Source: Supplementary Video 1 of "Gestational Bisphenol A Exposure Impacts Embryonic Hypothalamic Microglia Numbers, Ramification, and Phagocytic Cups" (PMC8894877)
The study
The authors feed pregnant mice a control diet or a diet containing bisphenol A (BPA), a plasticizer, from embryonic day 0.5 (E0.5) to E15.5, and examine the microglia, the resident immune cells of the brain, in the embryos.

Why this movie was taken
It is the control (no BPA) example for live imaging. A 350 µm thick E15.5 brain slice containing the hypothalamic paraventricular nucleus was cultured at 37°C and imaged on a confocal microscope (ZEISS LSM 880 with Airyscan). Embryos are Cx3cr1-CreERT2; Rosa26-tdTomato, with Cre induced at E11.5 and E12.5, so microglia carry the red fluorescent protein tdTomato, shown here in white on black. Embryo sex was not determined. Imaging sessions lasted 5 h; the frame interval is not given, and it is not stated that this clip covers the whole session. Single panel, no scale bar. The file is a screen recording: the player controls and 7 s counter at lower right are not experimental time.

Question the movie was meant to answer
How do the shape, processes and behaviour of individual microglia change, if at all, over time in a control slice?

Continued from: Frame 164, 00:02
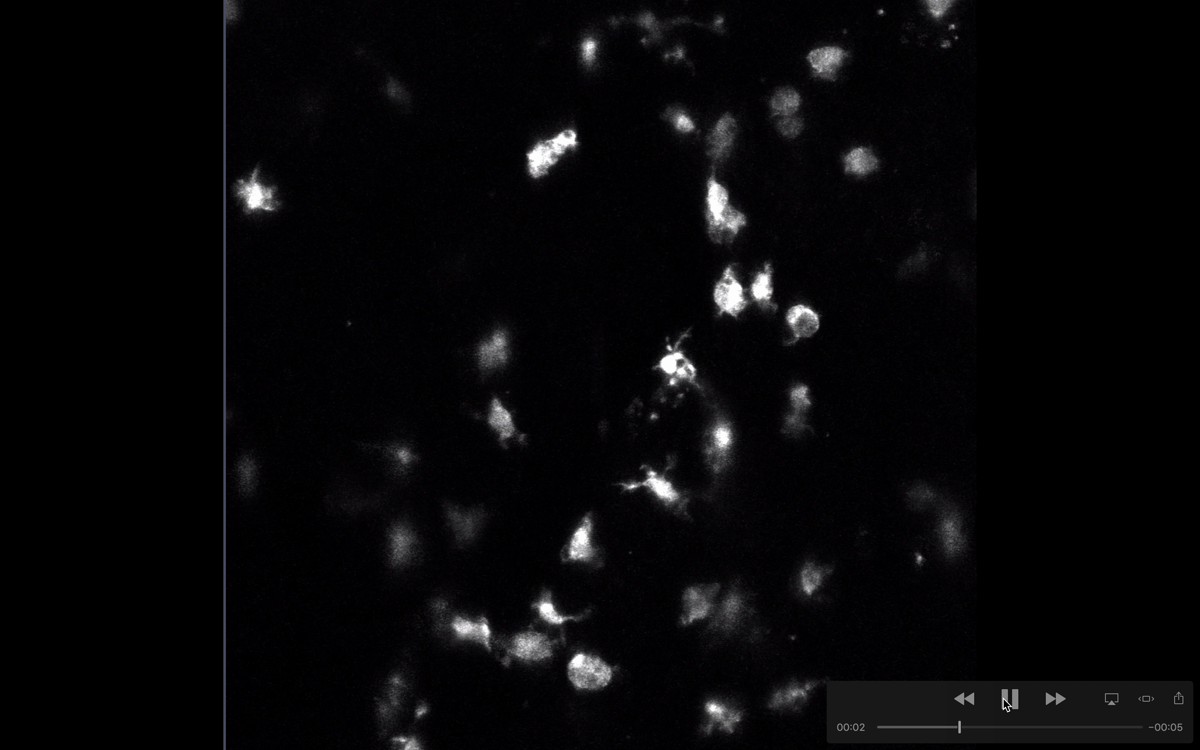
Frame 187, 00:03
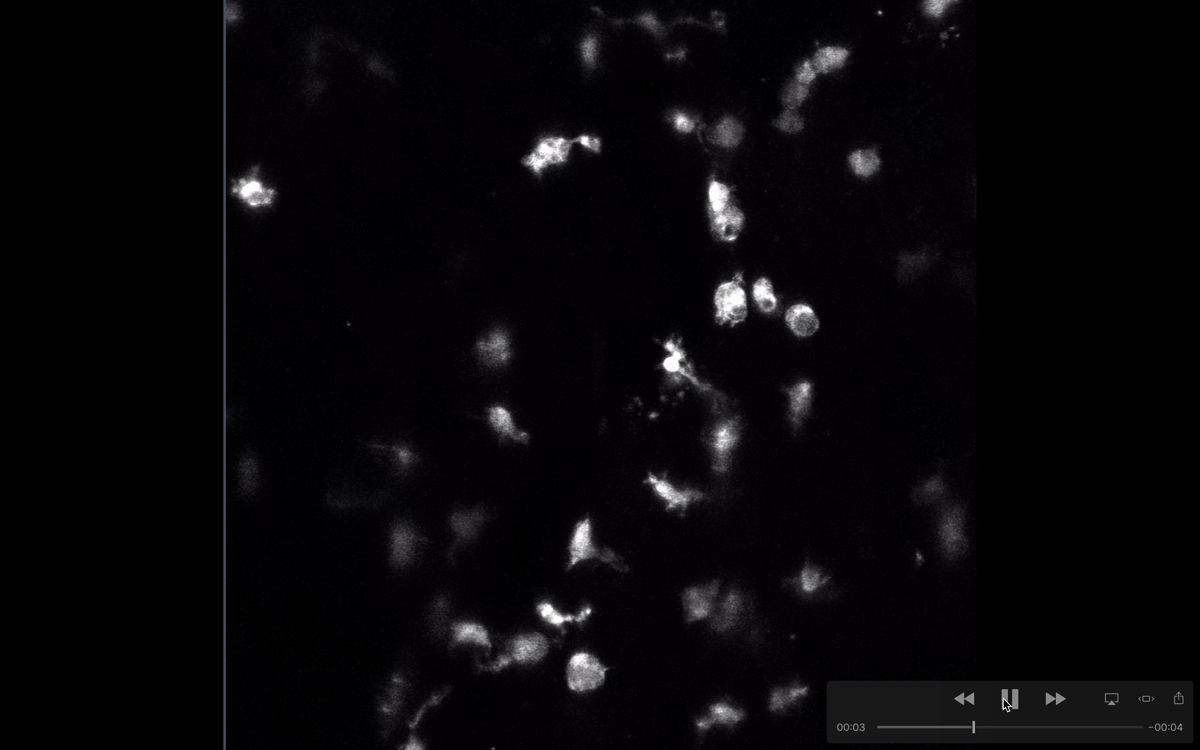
The microglia are channelling cytoplasm into a few longer, shaped processes and still folding new cups. The bright cell left of the column narrows its rod into a thin neck with a swollen tip, and its body follows, ending about one body width from its original place. The front has therefore kept its direction long enough to produce a short crawl.

The middle cell of the row gives the clearest cup sequence: it drops its spike, curls a hook from the opposite pole, then closes it into a ring around a dark space. Macropinocytosis or engulfment of unlabelled material both fit. The lower, paler of the paired column cells also gains a dark-centred ring.

The central cell gathers its fork into a knob and builds up the strand toward its original neighbour, now a blurred cell below it. The strand is probably the central cell's own process; contact remains unproven. A triangular cell lower down grows a loop, then stretches it into a process. The upper chain reconnects as beaded bodies, so its separation was temporary or only apparent. The large round cell's vacuoles become less distinct, though earlier they reappeared.

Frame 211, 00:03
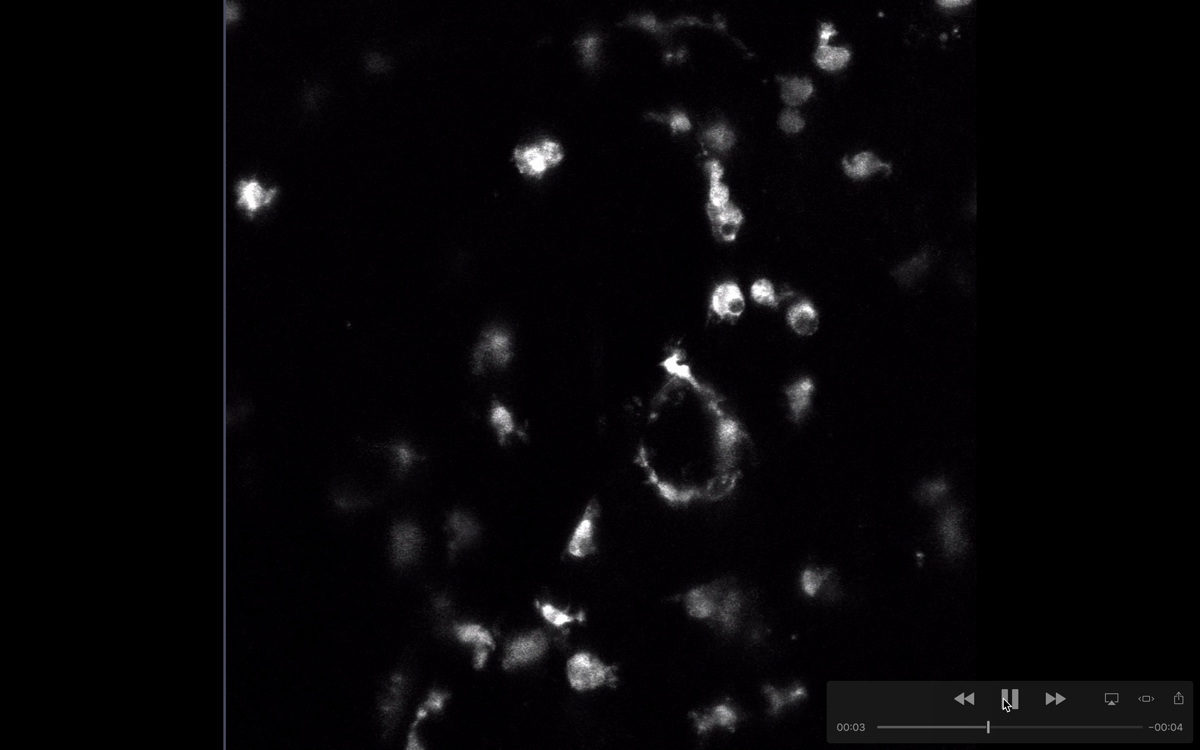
Three microglia now line up their processes around one large unlabelled space, several cell bodies across and far bigger than any single-cell cup so far. They are the central cell, its blurred neighbour and a third cell below, and they have bordered this space since 00:00. The central cell thickens its strand onto the blurred neighbour while the third cell bristles with fine tips. Then, within about one step, the third cell sweeps arms both ways and a thin strand descends from the central cell through the fragments, leaving a nearly closed ring. The shared curve suggests they follow an existing surface, perhaps a vessel or a cluster of unlabelled cells. Joint engulfment is a guess, and processes entering the focal plane could add to the abruptness.

The bright cell left of the column curls in its neck, absorbs it and rounds up. Its body slips back part of the way but keeps most of its advance, so the polarity lapses after a real move. The upper paired column cell extends a process toward the faint cell above, then beads and shortens it. Its partner's ring persists throughout, and the lowest column cell forms a similar one, while the middle row cell's ring vanishes without visible cargo.

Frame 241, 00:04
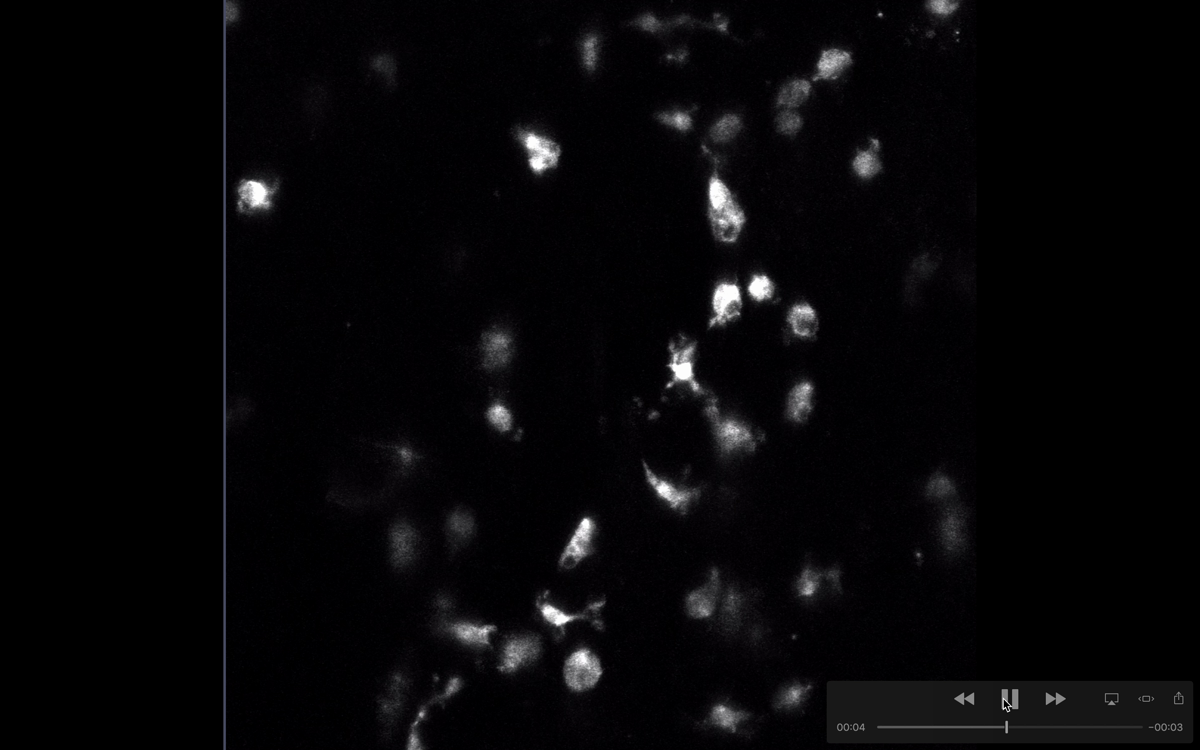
The enclosure is coming apart, and the cells leave it one arm at a time. The central cell's strand through the fragments thins into beads, while its link to the blurred neighbour fades but persists. The third cell gradually withdraws the arm nearest the blurred neighbour, leaving a crescent along the same curve. The unlabelled space does not visibly shrink, which weakens joint engulfment and favours cells temporarily spreading along an existing surface. The central cell meanwhile builds a branched tuft on the side facing away, and the blurred neighbour pushes out a feathery branch on its outer side, so both probably redeploy actin and membrane there.

Cups differ in lifetime: the middle row cell throws out a thin loop toward the lowest column cell and loses it within about one step, and the lowest column cell's dark-centred ring disappears, yet the paler paired column cell's ring endures, perhaps as a vacuole. The upper pair compacts into one tapered outline, but its bright front and paler rear remain distinct, against fusion. The large round cell smooths, while the cell above it extends a forked process. Most bodies barely travel in this interval.

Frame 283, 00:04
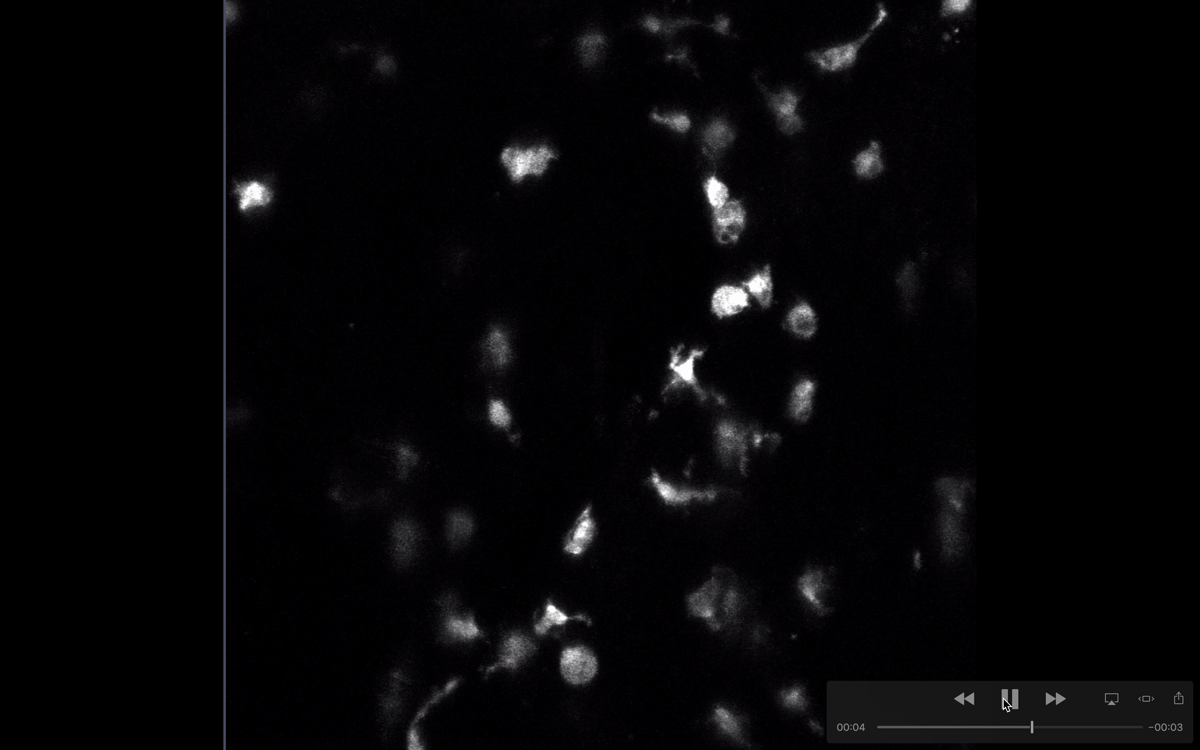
The microglia in the column keep their identities while touching: the small bright cell rounds up and stands out clearly, pressed against the larger paler one. That argues further against fusion. The larger cell now keeps more than one small dark-centred ring, better explained by lasting vacuoles than by open cups, though their contents are unlabelled. Below, the lowest column cell withdraws its tail and rounds up, then the middle row cell sprouts toward it until they touch.

The bright cell left of the column pushes out a lobe, draws it back within a few steps, then ruffles on several sides and spreads sideways, without settled polarity. In the upper chain, by contrast, the top cell steadily lengthens a knob-tipped process and stretches into a spindle, probably adopting a migratory shape, but its body has barely moved.

The central cell sharpens its tuft into stiff arms as its link to the blurred neighbour breaks up. The third cell shortens one arm of its crescent and re-extends the other, the one it had withdrawn beside the blurred neighbour, along the same curve. Returning to that path supports a shared surface as guide. The blurred neighbour itself keeps branching outward, away from the space.

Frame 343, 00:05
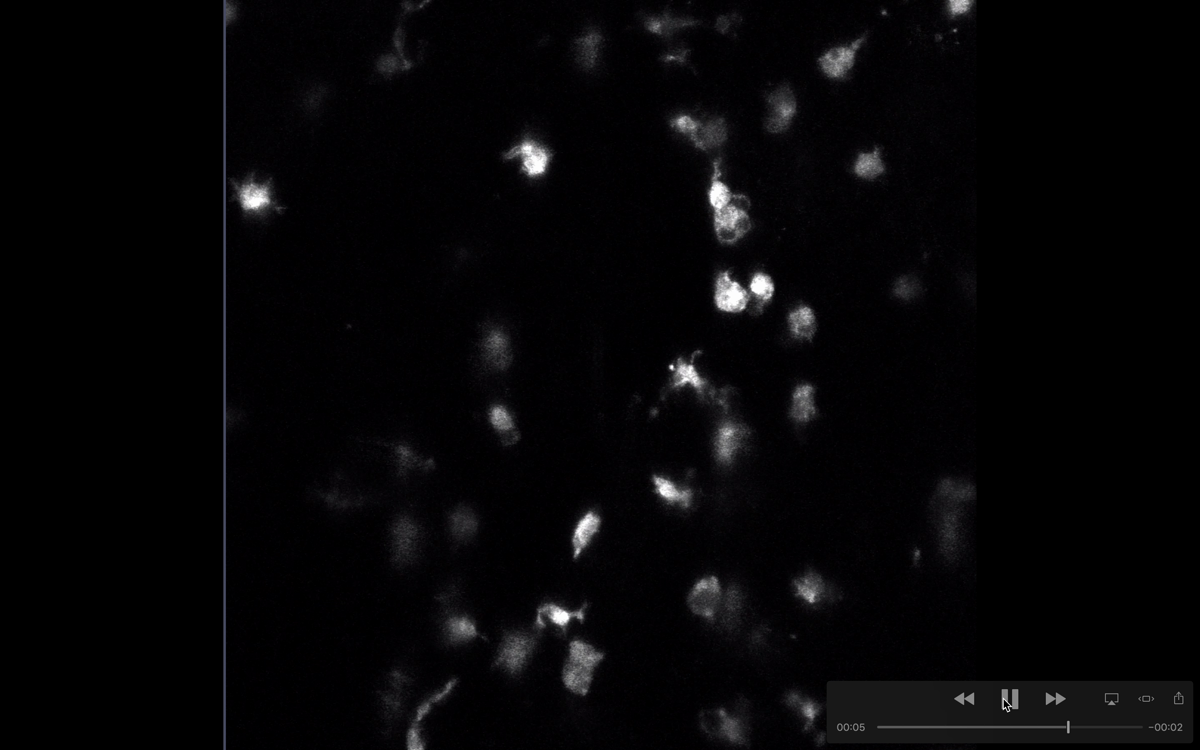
The large round cell gives the strongest sign of division so far. It keeps the smooth sphere it has held for many steps, then elongates and, within two steps, opens a deep cleft between two near-equal lobes before they flatten against each other. Its total tdTomato signal does not rise, so a second cell sliding in is unlikely. Mitotic rounding followed by a cleavage furrow fits, although no chromosomes are labelled and cortical contraction remains possible. The bright cell left of the column also forms a dumbbell, but it re-merges and sprouts a bent process, so that one is not dividing.

The top cell of the upper chain shortens its process, regrows it on the same side for about three steps, rounds up almost in place, then points it that way again. It keeps a preferred direction without travelling. The third cell gathers its curved crescent into a compact body, so alignment along the shared curve was temporary. The central cell thins its stiff arms, while its beaded link to the blurred neighbour brightens, then fades.

In the paired column cells, the small bright cell sends a side spike across the larger one, and later a thin-walled loop there. The larger cell's dark-centred compartments now number three, suggesting longer-lived vacuoles; cargo is unproven.

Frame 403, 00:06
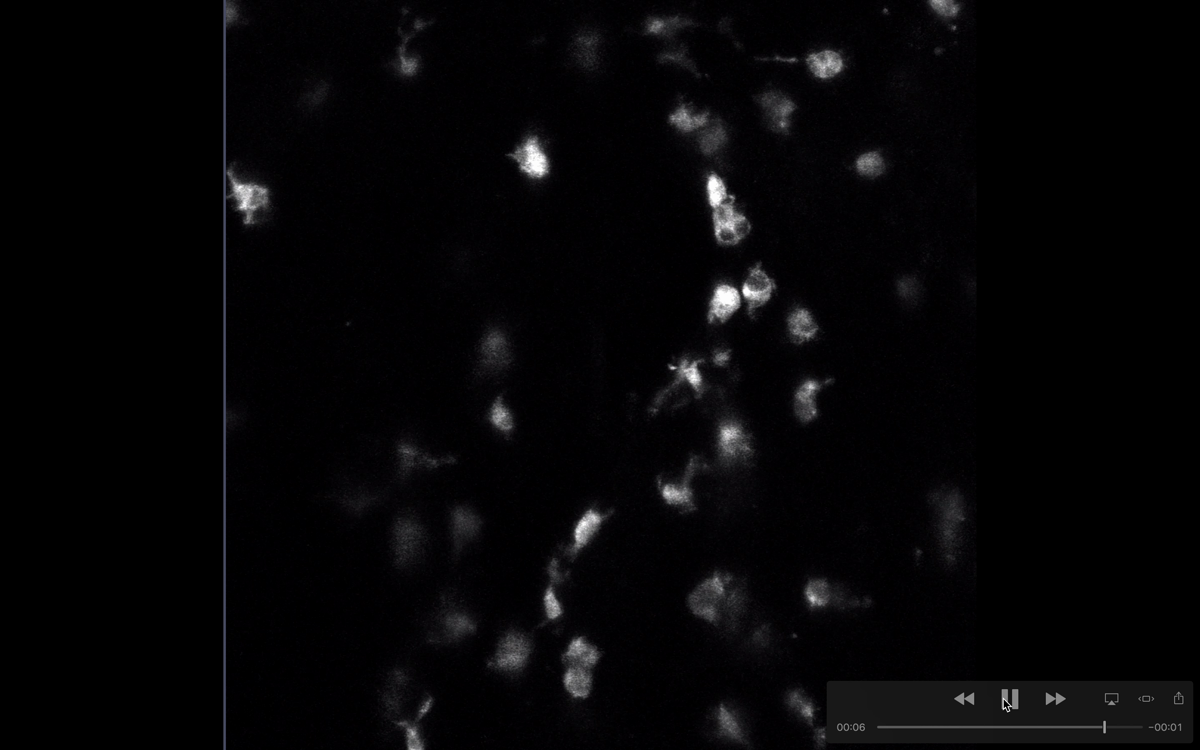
The large round cell has now become two similar-sized, rounded lobes with a cleft that persists step after step, unlike the dumbbells that re-merged. Each lobe carries about half the tdTomato signal, their combined outline is about a quarter larger than the earlier sphere, and the lower lobe sends out a thin process of its own. Division is therefore probable, and embryonic microglia are known to multiply in place [PMC10213237]. Chromosomes and the final cut are not visible, so it is not proven.

Cup formation continues beside the column. The middle row cell presses against the lowest column cell, then opens from a compact body into a thin-walled ring around a large dark space as its neighbour rounds up and a gap appears. This could be an engulfment cup or a swelling vacuole; cargo is unproven. The paired cells above briefly share one outline, then separate again, weighing against fusion, and the larger keeps its dark-centred compartments.

The central cell spreads a strand back among the fragments, while a knob on its other side becomes isolated. Above the large round cell, the forked cell draws in its arms and elongates into a chain with the spindle-shaped cell. Near the top, a rounding cell draws a blunt hook out into a long, thin process over about three steps.

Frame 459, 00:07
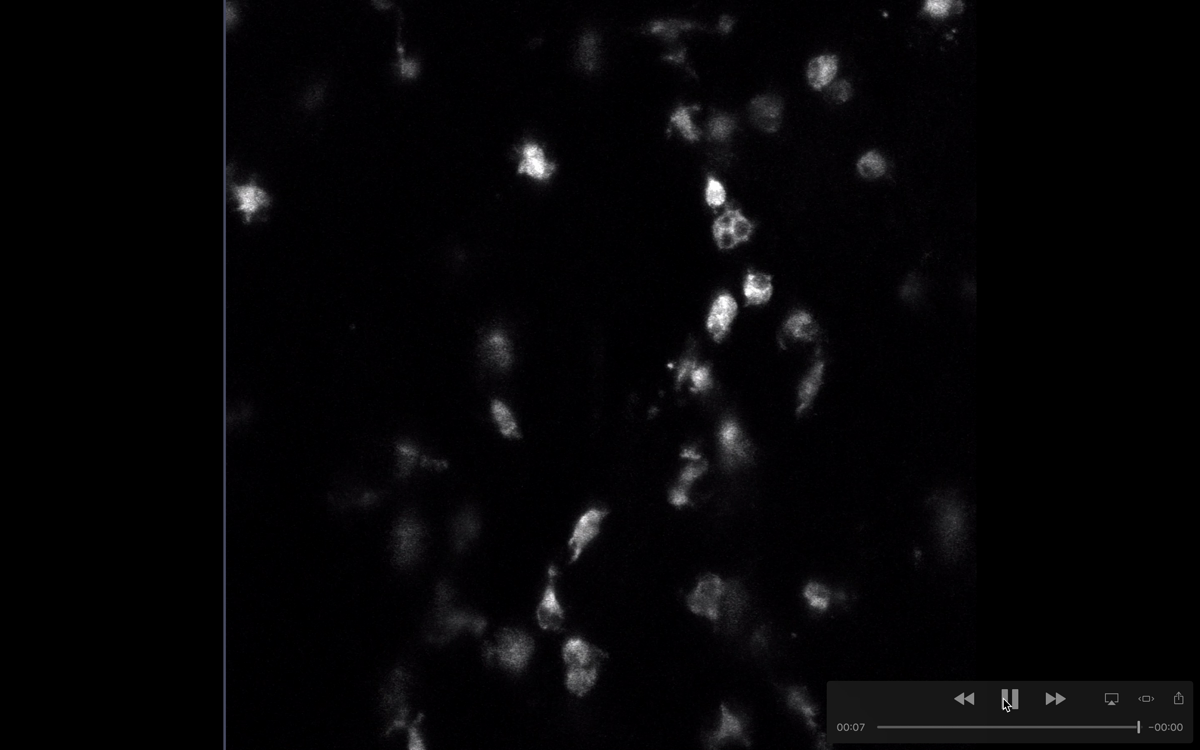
The control microglia end as they began, remodelling quickly, and most bodies now hold position. The large round cell remains two rounded lobes with a clear cleft, and each extends its own short protrusions. Acting as two units for this long makes division more likely than a contracting single cell, though the final cut is not resolved. A fainter round body appears beside the top round cell after its long process vanishes, but a neighbour entering the plane is as likely as division.

The middle row cell reduces its large dark space to a smaller one capped by dense cytoplasm, consistent with a cup closing or a vacuole shrinking; cargo remains unproven. The lowest column cell blows out a thin-walled pouch and takes it back. The larger paired cell keeps its three dark compartments, supporting stable vacuoles. The small bright cell beyond it reaches thin loops back over it, and a cell above briefly sends a thin process to the small cell, then withdraws it.

The central cell collapses its strand into spots, while the bright cell left of the column passes through another dumbbell and re-forms as one body. Beside the column, a cell pulls in its side process and stretches into a spindle toward the outer row cell, which extends a hook toward it. Probing, brief contact and retraction continue to the end of the clip.

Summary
These microglia, filled with tdTomato, continually rebuild their surface. They probably use actin assembly to push out processes and cups, and actomyosin contraction to recover them. At 00:00 the population mixes amoeboid cells with a bipolar cell and a branched central cell. Most bodies stay near their place, but a few crawl behind a leading process. By 00:02 the central cell has slid more than two body widths into its former side arm, reaching about four by 00:07. A small bright column cell passes a larger, paler one by 00:02, travelling more than three body widths. The bright cell left of the column advances about one body width by 00:03, then slips back by about half. At about 00:03 to 00:04, processes briefly follow a curve around an unlabelled space. From 00:04 to 00:05 a large round cell cleaves into two lobes that persist, a probable division. Fusion and cargo uptake are not demonstrated. Times are player times, not biological rates.

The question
The movie largely answers it for shape, but not for function. Individual control microglia change form at almost every one of the 70 distinct images: the central cell goes from branched (00:00) to looped (00:02) to compact (00:07), while the left-hand bright cell cycles through lobes, rods and dumbbells. Most cells probe locally, a few relocate, and one probably divides. Rings and cups form and disappear, but some dark compartments last. Long processes seem fewer by 00:07, although the mean signal falls by more than half and several cells blur, which could exaggerate this. Without a frame interval, scale, depth or cargo label, I cannot give speeds or prove phagocytosis. One control slice cannot show BPA's effect or exclude slicing-induced activation.

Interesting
First, the small bright cell threads a process across the paler cell, and its body follows within the paler outline (00:01 to 00:02) and emerges beyond it. I am fairly confident, because the two brightnesses stay distinct throughout. It may crawl along its neighbour or a shared track; E15.5 hypothalamic microglia are reported to migrate in contact with radial glia after an insult [PMC10213237]. Three-dimensional imaging with labelled radial glia and vessels would test this.

Second, the large round cell holds a smooth sphere, then cleaves (00:04 to 00:05) into two lobes with about half the signal each, which later send out their own processes. Division is likely, but an unusually long-lived constriction is possible. A chromosome label would settle it, and show whether BPA changes how often it happens.

Third, the paler column cell shows one dark compartment by 00:03 and three from about 00:05. They could be accumulating phagosomes or macropinosomes; I am confident of the compartments, not of their contents. Lysosomal dyes, dextran, and labelled dying cells or progenitors would distinguish these. Similarly, the central cell, its blurred neighbour and the cell below border one dark space throughout and outline it most fully at 00:03 to 00:04. Labelling endothelium in a z-stack would show whether it is a vessel.

